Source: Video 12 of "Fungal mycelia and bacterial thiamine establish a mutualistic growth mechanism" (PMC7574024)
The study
The authors grow the filamentous fungus Aspergillus nidulans and the bacterium Bacillus subtilis alone and together, and use imaging, genetics and chemical analysis to test how each affects the other's movement, spread and growth.

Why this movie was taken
It is the fungus-free control of a soil-sandwich experiment. Two pieces of agar were placed a few millimetres apart and the gap was filled with soil particles. The right agar carries the inoculum, here B. subtilis alone; the left agar is new. Green is fluorescence from the bacteria (the paper's green strains carry a plasmid expressing ZsGreen); grey is the transmitted-light image. Single wide panel: left agar, soil in the middle, right agar. The caption gives one image every 30 min for 48 h, but the file has 49 frames, which would fit one per hour; the interval is therefore unsure. The printed clock reads 00 in both the first and last frames, so it cannot be relied on. Scale bar 1,000 µm.

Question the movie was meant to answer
Without the fungus, where is bacterial fluorescence seen across the right agar, soil and left agar, and does its distribution change over time?

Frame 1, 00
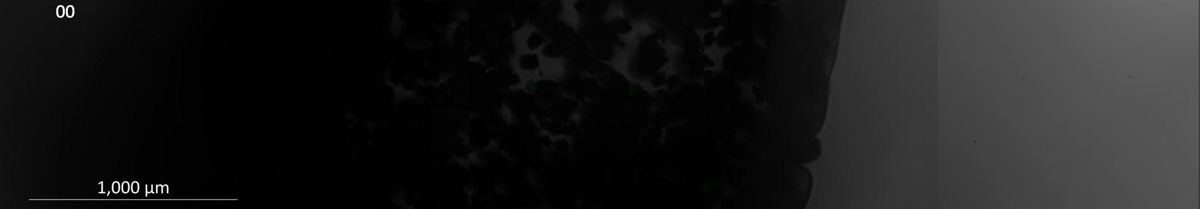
Bacillus subtilis, a motile soil bacterium, has been placed alone on one agar block and faces a bed of soil particles, with new, uninoculated agar beyond it. Its rod-shaped cells swim with rotating flagella, but swimming needs a continuous film of liquid: on soil-like porous surfaces, flagellar dispersal of bacteria practically stops once films thin and disconnect [PMC4725831]. From other work, B. subtilis can also swarm over moist surfaces in groups, helped by the surfactant surfactin, or expand by growth and sliding. Soil interrupts these routes, because air-filled pores break up the water. Fungal hyphae are known in other systems to carry a water film across such gaps [PMC9476585], and this control removes that bridge. It asks whether the bacteria, through their own growth and motility, can enter the soil or reach the fresh agar.

At the start, no ZsGreen population stands out in any compartment, and the inoculated agar is nearly clear, with only a few dark specks that cannot be identified as cells. The population here is probably still too sparse to detect, or the inoculum lies outside the field. A few barely detectable fluorescent specks sit among the particles; soil grains or organic scraps often autofluoresce, so they are not good evidence of bacteria. The particles are packed with irregular light-transmitting pores, whose water content cannot be judged. Most of the soil and the adjoining new agar transmit little light, so darkness there says nothing about bacteria, and particles may hide even fluorescence.

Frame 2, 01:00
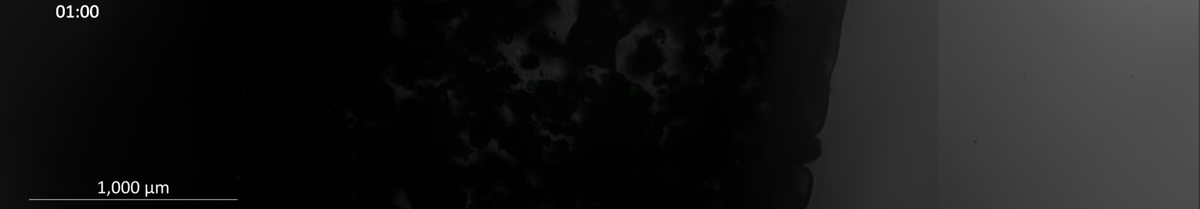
Bacillus subtilis gives no detectable sign of growth or spread over this interval: no ZsGreen population appears in the inoculated agar, the soil or the new agar. The cells are probably still in lag phase or only a few divisions along, too sparse to register at this magnification, or they lie outside the field. The dark specks on the inoculated agar do not enlarge, so they show neither swimming cells nor growing microcolonies and may simply be debris. The slight overall dimming of this agar is not evidence of a bacterial lawn.

The soil is what changes, as several light-transmitting pores alter their outlines while the agar edge moves by only about 4 µm. Particles are probably settling, or water drawn from the agar is redistributing by capillarity; the images cannot separate these. Either could join or break the liquid films that swimming cells need. One faint fluorescent speck vanishes as the particles rearrange and another comes into view near the new agar, so such specks probably belong to the soil rather than to arriving bacteria.

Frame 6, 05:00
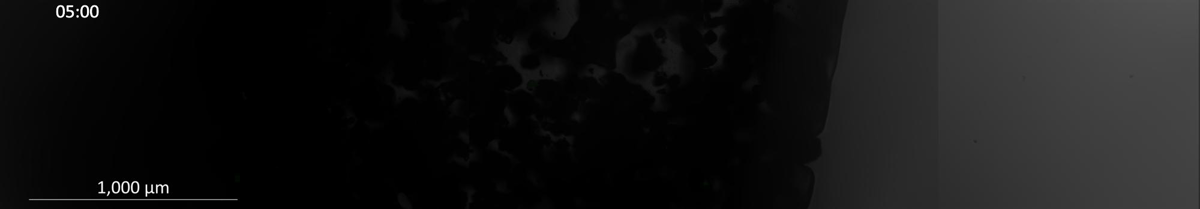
Bacillus subtilis still shows no detectable front, colony or advance into the soil, so this remains a quiet establishment phase. If the clock is right, four hours have passed. In warm, rich medium that could allow many doublings, yet no ZsGreen signal builds in the inoculated agar and its dark specks neither enlarge nor move. The founders are probably still too few, growing slowly or outside the field. This agar dims gradually, but light-transmitting soil pores also darken slightly, so drifting illumination or condensation is likelier than a spreading lawn.

The soil rearranges mainly in the first hour, as particles narrow or reshape a few pores, changes less in the second and then nearly holds still, suggesting that early settling or wetting has slowed. Of the faint fluorescent specks among the particles, one is lost by 04:00 and three remain, fixed and no brighter. Bacteria that were growing should brighten, so these fit soil autofluorescence better, though a few trapped, non-growing cells cannot be excluded.

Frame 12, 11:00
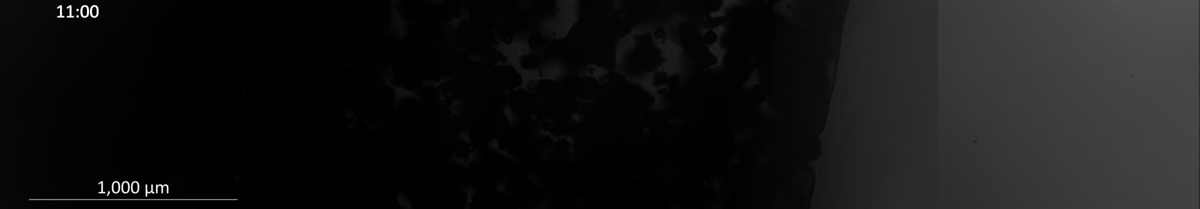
Bacillus subtilis still makes no detectable advance. Over six more clock hours, no ZsGreen signal emerges in the inoculated agar, at its soil-facing edge, or in the new agar, and the few fluorescent specks among the particles stay unchanged. Lag phase alone is becoming a weaker explanation, because B. subtilis on warm, nutrient-rich agar normally resumes division within a few hours. More probably the growing population lies outside the field and has not expanded this far, or cells here remain too sparse or dim to register. In this dim transmitted light, small unlabelled-looking clusters would be easy to miss. The dark specks on the agar keep the same place, size and contrast, which supports debris over microcolonies.

The soil has nearly settled: its larger pores keep their shapes, with only slight shading changes. The inoculated agar's soil-facing edge stays equally sharp overall and recedes by no more than about 5 µm, so any drying or wetting at the contact is slow. No bacteria are seen using the contact to enter the soil.

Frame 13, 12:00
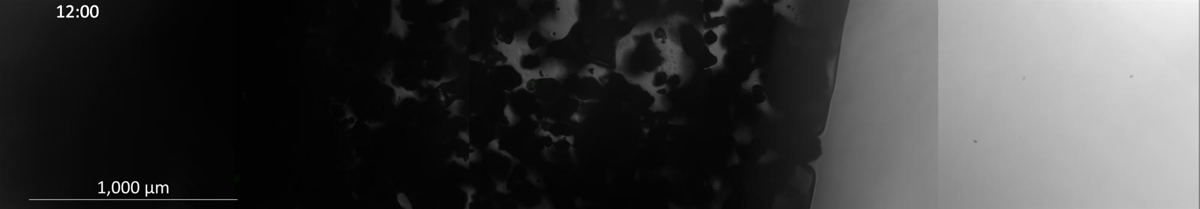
Bacillus subtilis shows no detectable growth or spread in this hour: no ZsGreen signal appears in the inoculated agar or the new agar, and nothing changes among the particles. The inoculated agar and the soil pores brighten abruptly together, about threefold, which reflects a change in lamp, exposure or condensation rather than bacteria. A living lawn would not clear this fast across agar and soil alike, so the reversal strengthens the earlier view that the slow dimming was not growth.

The dark specks on the agar keep the same places, size and contrast, and half a day without enlargement fits debris better than dividing microcolonies. The soil keeps its main pore pattern, and a smooth, darker strip along the agar edge becomes clearer. It could be a sloping agar edge or a water meniscus; if water, it might let cells swim along the contact, but no bacteria are seen there.

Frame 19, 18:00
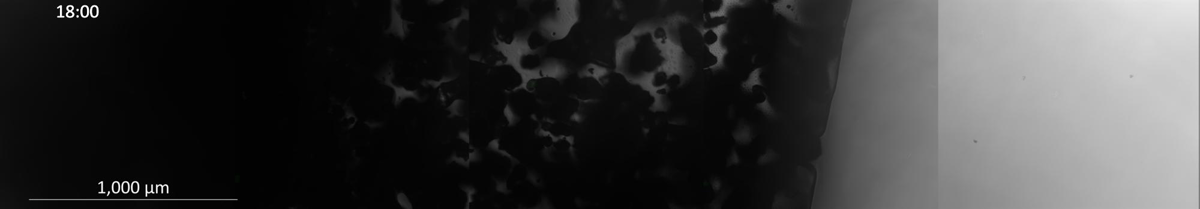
Bacillus subtilis is now growing on the inoculated agar, before any ZsGreen can be seen: small textured bodies appear in transmitted light where the agar was clear. Two are faintly visible from about 16:00 and two more, nearer the soil, by 17:00-18:00, when each measures roughly 40-65 µm across. They enlarge in place, as microcolonies founded by scattered single cells or small groups would, whereas the dark specks remain unchanged and are probably debris. Their founders must have been dividing for some hours below the limit of detection. That ZsGreen still gives no signal probably means that too little has accumulated in such thin layers of cells to pass the display's threshold.

The agar-soil contact also changes slowly while the main pores hold their shapes. The agar margin recedes by roughly 10 µm and softens slightly in places. The agar is probably losing water and shrinking, or a water film is creeping over the contact; slight focus drift could contribute. Drying would limit swimming and swarming, whereas a film could help cells enter the soil, but no cells are seen in the soil or the new agar.

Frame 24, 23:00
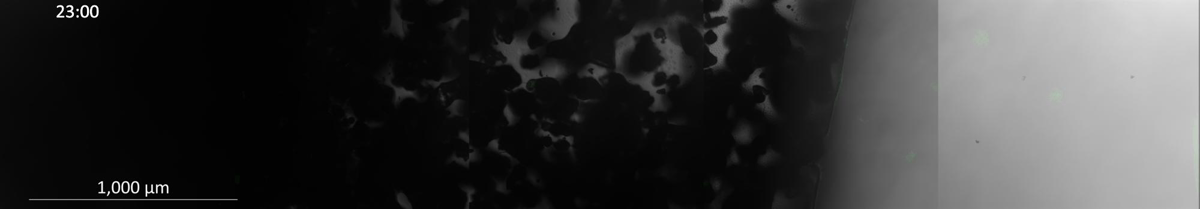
Bacillus subtilis microcolonies now become fluorescent: ZsGreen patches emerge on the inoculated agar, faintly from 20:00 and more distinctly by 22:00, on the same sites where small bodies were already growing in transmitted light. The signal follows their first appearance by about four hours, probably the time needed for cells to pile up and the protein to accumulate and mature. In transmitted light the two larger microcolonies roughly double in width from 18:00, to about 100 µm, while staying in place. That fits growth from scattered founders better than a swarm advancing as a front.

A thin, broken signal also appears along the soil-facing agar edge from about 21:00, more than a millimetre from another at the field's far margin by 22:00. Cells are probably growing or collecting in a water film at the edge, though light scattered there could contribute. This edge is moving: the agar recedes about 15 µm more while the soil stays still, as expected of drying agar. The bacterial signal stops at the contact: nothing new appears among the particles or in the new agar, although dark soil could hide sparse cells.

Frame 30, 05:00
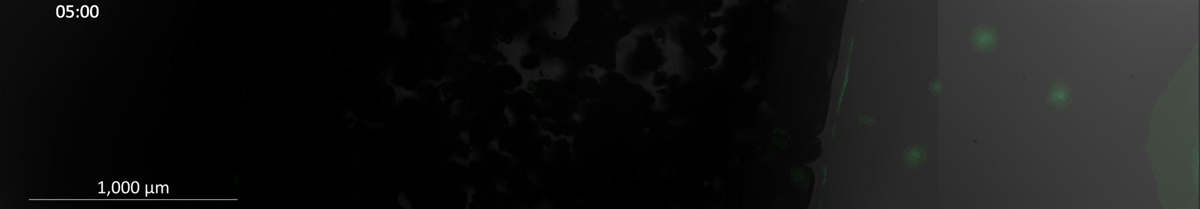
Bacillus subtilis is multiplying on the inoculated agar at the sites it already held. The scattered microcolonies brighten two- to threefold in place after midnight, the larger reaching about 110-120 µm, as expected of dividing founders. The line along the agar edge strengthens about fivefold into continuous streaks, probably cells growing in a water film. It also keeps shifting away from the soil by some 25 µm, so the agar is probably still shrinking. The transmitted-light picture repeats the first day's from midnight on, so only ZsGreen reports on this second day.

At the margin farthest from the soil, ZsGreen glow strengthens steadily and spreads inward. A dense population is probably growing just outside the field, supporting the earlier idea that most of the inoculum lies there. The sharp curved border of the glow is an intensity step in the display, so it marks no colony front and gives no migration speed.

Faint patches also appear among the nearest particles from about 02:00, within roughly 250 µm of the agar. They arise from nothing, unlike the fixed soil specks, and may be the first cells in wet pores, though scattered light remains possible. Deeper soil and the new agar show no new signal.

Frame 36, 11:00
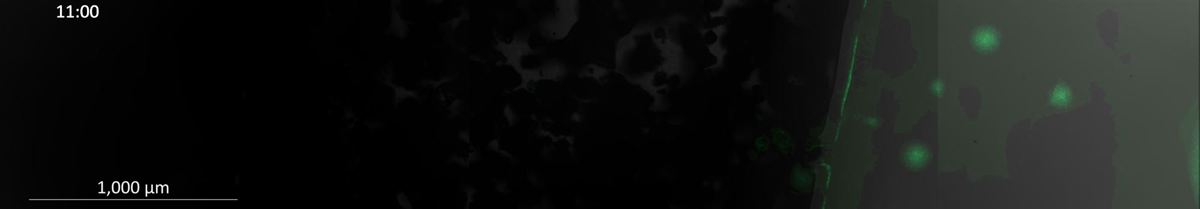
Bacillus subtilis is building up where it has settled, while still not penetrating far into the soil. The microcolonies roughly double in central brightness from 05:00 but widen by only about 5-35%, so cells are probably stacking and ZsGreen accumulating. From about 06:00, one colony sends faint threads in opposite directions, reaching about 200 and 300 µm by 09:00. They probably follow a wet groove or consist of cell chains.

Cells along the agar edge form a stronger, more continuous line, about 2.5 times brighter, consistent with growth in a water film. The nearby soil patches also brighten in place, making a few wet-pore colonists more plausible; two fainter patches join them within a similar distance of the agar by about 10:00-11:00, although scattered light remains possible. Deeper soil and the new agar show no new signal.

A dim, angular sheet covers much of the agar between 07:00 and 11:00. A thin film of cells is possible, but its alignment with the image seam and shifting holes suggest a display threshold crossed by diffuse glow. The brighter rim strengthening at the far margin is better evidence of a dense population beyond the field.

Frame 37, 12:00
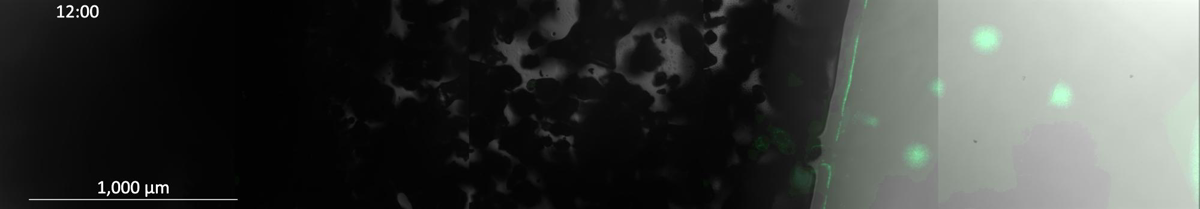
Bacillus subtilis holds its positions over this hour, with the same microcolonies, edge line and few patches among the nearest particles. The edge line and soil patches brighten by about a fifth and the unsaturated smaller colonies by slightly less, continuing the previous hours' steady build-up. The larger colonies look much paler and brighter only because the transmitted-light picture beneath them, still a repeat of the first day, jumps in brightness; this is not a burst of growth and says nothing about the agar or soil now.

The ZsGreen glow at the margin farthest from the soil strengthens by about 15%, and a brighter step within it reaches some 70 µm farther in. A dense population beyond the field is probably still growing. The glow rises in bands, and the dim sheet's holes shrink and shift at the same time, so its outline is an intensity contour rather than a true colony edge.

Deeper soil and the new agar show no new signal, so the bacteria are thickening their existing footholds rather than taking new ground.

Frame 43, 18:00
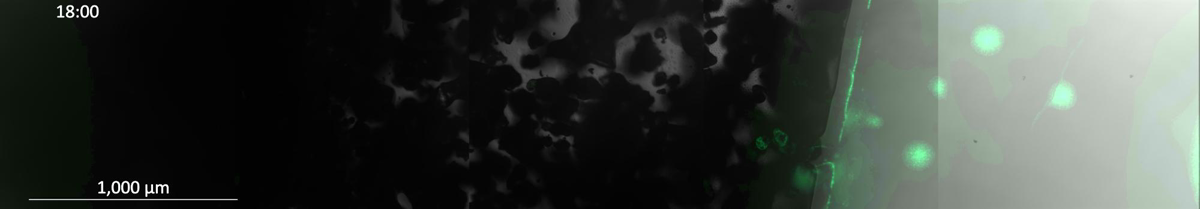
Bacillus subtilis is still building up on the inoculated agar and at its soil-facing edge, without a visible front into deeper soil. The edge line brightens, and a diffuse ZsGreen cloud between it and the nearest small colony grows denser and spreads, joining the two. Cells are probably multiplying and moving through a shared thin water film. Tiny specks beside the line come and go, perhaps motile cells or clusters, though noise could do this. The larger microcolonies stay in place and widen little, while one again shows its fine threads.

Among the nearest particles, about 300 µm from the agar, the patches sharpen into brighter ring-like outlines. This favours cells growing in water held around particles, but autofluorescence is not excluded, and no new patches appear farther in.

A dim sheet appears abruptly on the new agar at 18:00, with no signal crossing the soil. Like the flat sheets still shifting on the inoculated agar, it is more likely background glow crossing a display threshold than bacterial arrival.

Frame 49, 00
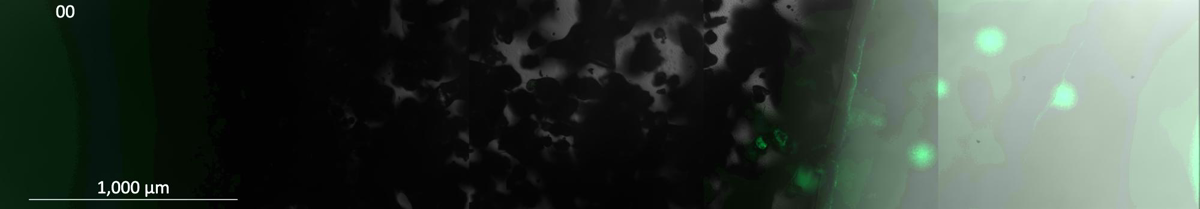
Bacillus subtilis ends the movie still concentrated on the inoculated agar, with no detectable population in deeper soil. The soil-edge population reverses its earlier build-up: from about 20:00 its bright line thins and breaks up to about a third of its strength, and the neighbouring ZsGreen cloud and small colony dim. The large microcolonies keep their width and nearly all their brightness, and the patches in the soil stay sharp, so a general loss of ZsGreen or focus is unlikely, though the edge alone may tilt out of focus. Cells may be leaving or declining as their water film drains. The colonies and line shift roughly 7-14 µm away from the soil patches, most near the contact, supporting agar shrinkage through drying. The transmitted-light picture still belongs to the first day.

The ring-like patches persist, one growing brighter before levelling off, without new ones farther in. Light scattered from the edge should have faded with it, so cells trapped in water around particles are likelier. At the far margin the glow extends further, consistent with continued growth outside the field.

Glow also builds over the new agar, spreading inward from its outer side about a millimetre, not from the soil. It rises steadily and faster than the inoculated agar's sheet, but resolves no colony; diffuse background and bacteria growing outside the field both remain possible.

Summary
Bacillus subtilis can spread by growth, sliding, swarming or swimming, but swimming needs continuous water, which air-filled soil pores interrupt. Times below assume hourly frames. No growing population was detectable for about 16 h, while the soil settled mainly in the first hour. Scattered microcolonies then appeared in transmitted light on the inoculated agar at about 16-18 h and became ZsGreen-positive from about 20 h, brightening in place like colonies from isolated founders. From about 21 h a line of signal formed along the soil-facing agar edge, probably cells in a water film. It strengthened until about 42 h, then thinned and broke up from about 44 h, perhaps as the film drained; the agar edge receded throughout. Patches appeared among the nearest particles from about 26-29 h and brightened in place without successors deeper in. A glow at the far margin suggests a denser population outside the field. By 48 h the bacteria remained concentrated on the inoculated agar, with little evidence of travel through soil. The transmitted-light images of the second day repeat those of the first, so only fluorescence reports on that day.

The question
The movie answers partly. Without the fungus, bacterial fluorescence is clearest on the inoculated agar and its soil-facing edge, absent at 00 and the first 11:00, faint at the first 23:00, and strong at the second 11:00 and final 00, when the edge is already fading. The distribution therefore changes, mainly by local build-up. In soil, growing signal stays within about 400 µm of the agar and never forms an advancing front; a few fixed specks elsewhere fit autofluorescence. From 42 h a glow rises on the new agar, but it spreads from the outer side and resolves no colony, so arrival through soil is not shown and its source is unsettled. In the companion movie with A. nidulans, ZsGreen floods the soil nearest the inoculum by about 24 h, moves through deeper soil by 36-39 h and appears on the new agar from about 42 h. That contrast fits a need for hyphae, but the starting bacterial loads in view differ, opaque particles could hide sparse cells, and one replicate of each cannot prove it.

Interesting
1. The edge population builds up, then falls to about a third while the large microcolonies stay bright. Cells may depend on a temporary water film and disperse or decline when it drains. I am fairly sure of the fading, since colonies and soil patches stay sharp, although local defocus at the edge could contribute, and I am unsure of the cause. Varying humidity, with a water dye and a viability stain, would test it.

2. Several separate microcolonies become visible within a few hours of each other, at about 16-18 h, some four hours before their ZsGreen, and one later sends out fine threads that stop at 200-300 µm. Founders may have arrived or resumed growth late, and the threads may be cell chains or cells in a groove. I am confident of the colonies but not their origin. Higher magnification from time zero, with flagellar and chaining mutants, would help.

3. Ring-like patches near the agar arise from nothing, brighten for many hours and hold up while the edge fades, without spreading. Constant autofluorescence would not do this, so cells trapped in water around particles are likely, with moderate confidence. Uninoculated soil, non-fluorescent bacteria and sampling of those particles would settle it.

